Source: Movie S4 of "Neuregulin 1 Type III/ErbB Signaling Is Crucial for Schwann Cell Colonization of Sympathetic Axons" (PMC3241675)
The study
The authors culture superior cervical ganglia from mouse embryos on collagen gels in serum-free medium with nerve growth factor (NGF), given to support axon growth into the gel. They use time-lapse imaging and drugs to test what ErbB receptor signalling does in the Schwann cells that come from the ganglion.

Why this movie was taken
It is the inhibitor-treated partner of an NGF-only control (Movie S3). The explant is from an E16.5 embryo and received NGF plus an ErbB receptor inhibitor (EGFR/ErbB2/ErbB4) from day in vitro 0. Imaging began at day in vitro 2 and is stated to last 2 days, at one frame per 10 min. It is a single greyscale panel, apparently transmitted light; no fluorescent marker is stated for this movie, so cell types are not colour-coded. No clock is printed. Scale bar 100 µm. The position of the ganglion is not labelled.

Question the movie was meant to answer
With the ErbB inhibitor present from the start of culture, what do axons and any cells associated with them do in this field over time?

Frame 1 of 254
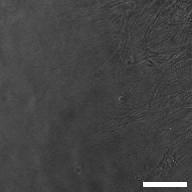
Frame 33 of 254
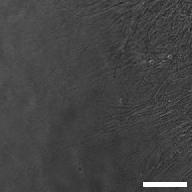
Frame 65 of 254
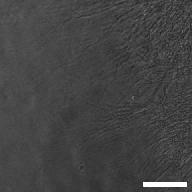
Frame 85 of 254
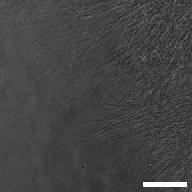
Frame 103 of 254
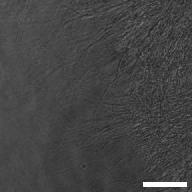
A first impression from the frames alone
Slow inward creep of gel and fibres gives way to outward shift of the mesh at about 25 h. The outlying body drifts steadily toward the dense side, about 23 µm in 27 h, and upper fibres drift the same way for about 17 h. The earlier notes then measured mesh fibres moving outward at 1-2 µm/h. Axons and growth cones are known to exert traction on their substrate. The inference is that a sparse network pulls gel inward, while a dense one is pushed or stretched outward, or is towed by its many growth cones. The background does not predict a change of sign, and the NGF-only partner showed almost no inward drift. The early and late values come from different objects, so it is not yet a proven reversal of one material.

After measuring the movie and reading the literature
Gel creeps inward while axon mesh slides outward
In one movie of nerve fibres growing into gel, the gel ahead of the fibre front crept back towards the fibres while the dense mesh 30-150 µm behind the front slid outward in the same hours, so the proposed clean switch from inward to outward at about 25 hours is only partly right.

Not tested: there are no beads, depth information, fixed dish marks or contractility drugs, and no second inhibitor movie was measured. Cause is therefore inferred, and the firm claim covers one movie.

Both motions are in the pixels. Ahead of the axon front an out-of-focus body creeps inward 23 µm in 26.7 h, and 18 of 18 gel features tracked from frame 61 go the same way overall. Behind the front, the dense mesh slides outward, reaching 2.2-2.5 µm/h.

The reader joined these as successive phases changing at about 25 h. They overlap: in 5 of 5 overlapping windows from frame 91 to 205, at least 92% of gel tiles ahead move inward while at least 95% of mesh tiles 30-150 µm behind move outward; in frames 111-150 it is all 159 and all 102. Kymographs show the dividing line travelling with the front. Opposite signs in one image exclude stage drift as the whole cause.

Time matters too, which supports part of the original reading. No outward zone is found before frame 60, when early edge fibres go inward at about 2 µm/h. Outward motion is first detectable at 10-15 h and ramps up. Inward gel speed fades after about frame 150, with a few tiles ahead slightly outward at the end. About half of the tracks begun at frame 41 turn round (25 of 48), but trackers can hand over from gel to mesh, and the marker body is overrun without visibly reversing.

Replication is modest. Opposite motions appear, weaker, in 3 of 4 other movies (S2, S3, S11). The Nrg1 type III knock-out S12 does not fit: mesh and gel both go inward and turn slightly outward only at the end. Early S2 could be stage drift. Specificity to the inhibitor is unlikely but not excluded.

The preferred mechanism (0.5) is that axons pull soft gel rearward while young mesh translates forward in bulk. The mesh is four to five times slower than the front and its raw pattern persists at 5 h lag, though static-removed persistence is inconsistent. Speed peaks 35-80 µm behind the edge, which fits towing by leading tips poorly. Older mesh slows, but is not shown to stop.

The retrieved passages and all five figures of the paper do not report this. The nearest opened paper, PMC5544698, describes forward bulk movement fading behind growth cones of single axons; what remains new is a field-scale example in gel.

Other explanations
1. Change in time of the same material, as proposed (0.3 as the main cause). For: edge fibres about 2 µm/h inward at f1-60, later mesh outward; 25 of 48 tracks from f41 and 22 of 52 from f81 turn round; inward gel speed fades near 25 h; S12 and S2 mesh change sign with time. Against: both signs coexist from about 15 h; the clearest marker is overrun without a visible reversal; trackers can hand over from gel to arriving mesh.
2. Stage drift, gel settling or drying as the whole cause (0.05). Against: opposite signs in one frame; S12 gel reads still before axons arrive. Could explain early S2.
3. Sparse versus dense network as the switch (0.2, overlaps 1). For: outward motion ramps up as the mesh thickens. Against: S12 dense mesh moves inward and older dense mesh in S4 is slower; that slowing is 0.4 µm/h raw but only to about 0.7-1.2 static-removed.
4. Apparent motion from tips and branches growing outward (0.15). For: axons keep arriving; poor static-removed persistence at 5 h in some tiles. Against: raw persistence, and speed well below the front.
5. Inhibitor-specific effect (0.1). For: S4 is the strongest case. Against: weaker counterparts in S2, S3 and S11; other inhibitor movies not tested.
6. Different focal depths for gel and mesh: cannot be tested in single-plane movies.

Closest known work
Nearest, opened in selected passages: PMC5544698. Chick sensory and Aplysia neurons; axon material moves forward in bulk, fastest beside the growth cone and declining with distance, attributed to adhesion friction; rearward flow in the growth cone. Same: forward behind, rearward at the front, decay with distance. Differs: single axons, minutes, about 13-18 µm/h, motion inside the axon. Left as new: both motions at the scale of an explant front and its collagen gel, over a day, much slower, in one clear movie.
PMC4624864 (opened, selected passages): rat DRG growth cones on soft gels, stress inward towards the growth cone neck, net force balanced by axon tension. Same: inward pull. Differs: polyacrylamide, single growth cones.
Search abstracts only: PMC3823856, PMC2975647, PMC5478281, PMC5635002. PMC4584967 opened, no match for the terms used. No paper mapping both motions around an explant front turned up in the searches; older gel-traction work outside the open collection was not reachable.

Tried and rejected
Background subtraction with an earlier gel image imprinted a fixed pattern and pulled speeds to zero: discarded. Static-removed correlation overstates slow motion and, for a weak pattern over static texture, returned no valid tiles at 0.05 px/frame or less, so signs and same-window fractions rest on raw correlation, biased to zero but not inventing motion in calibration. Reversal tracks are not accepted as proof because of template hand-off, but are counted for rival 1. The first S2/S11/S12 run failed at image edges, repeated in a check. My earlier wording that old mesh almost stops, that the two estimators agree from f131, and that gel motion is independent of time was too strong and is withdrawn. S7/S8 (inhibitor from DIV3) were not opened within the call limit.

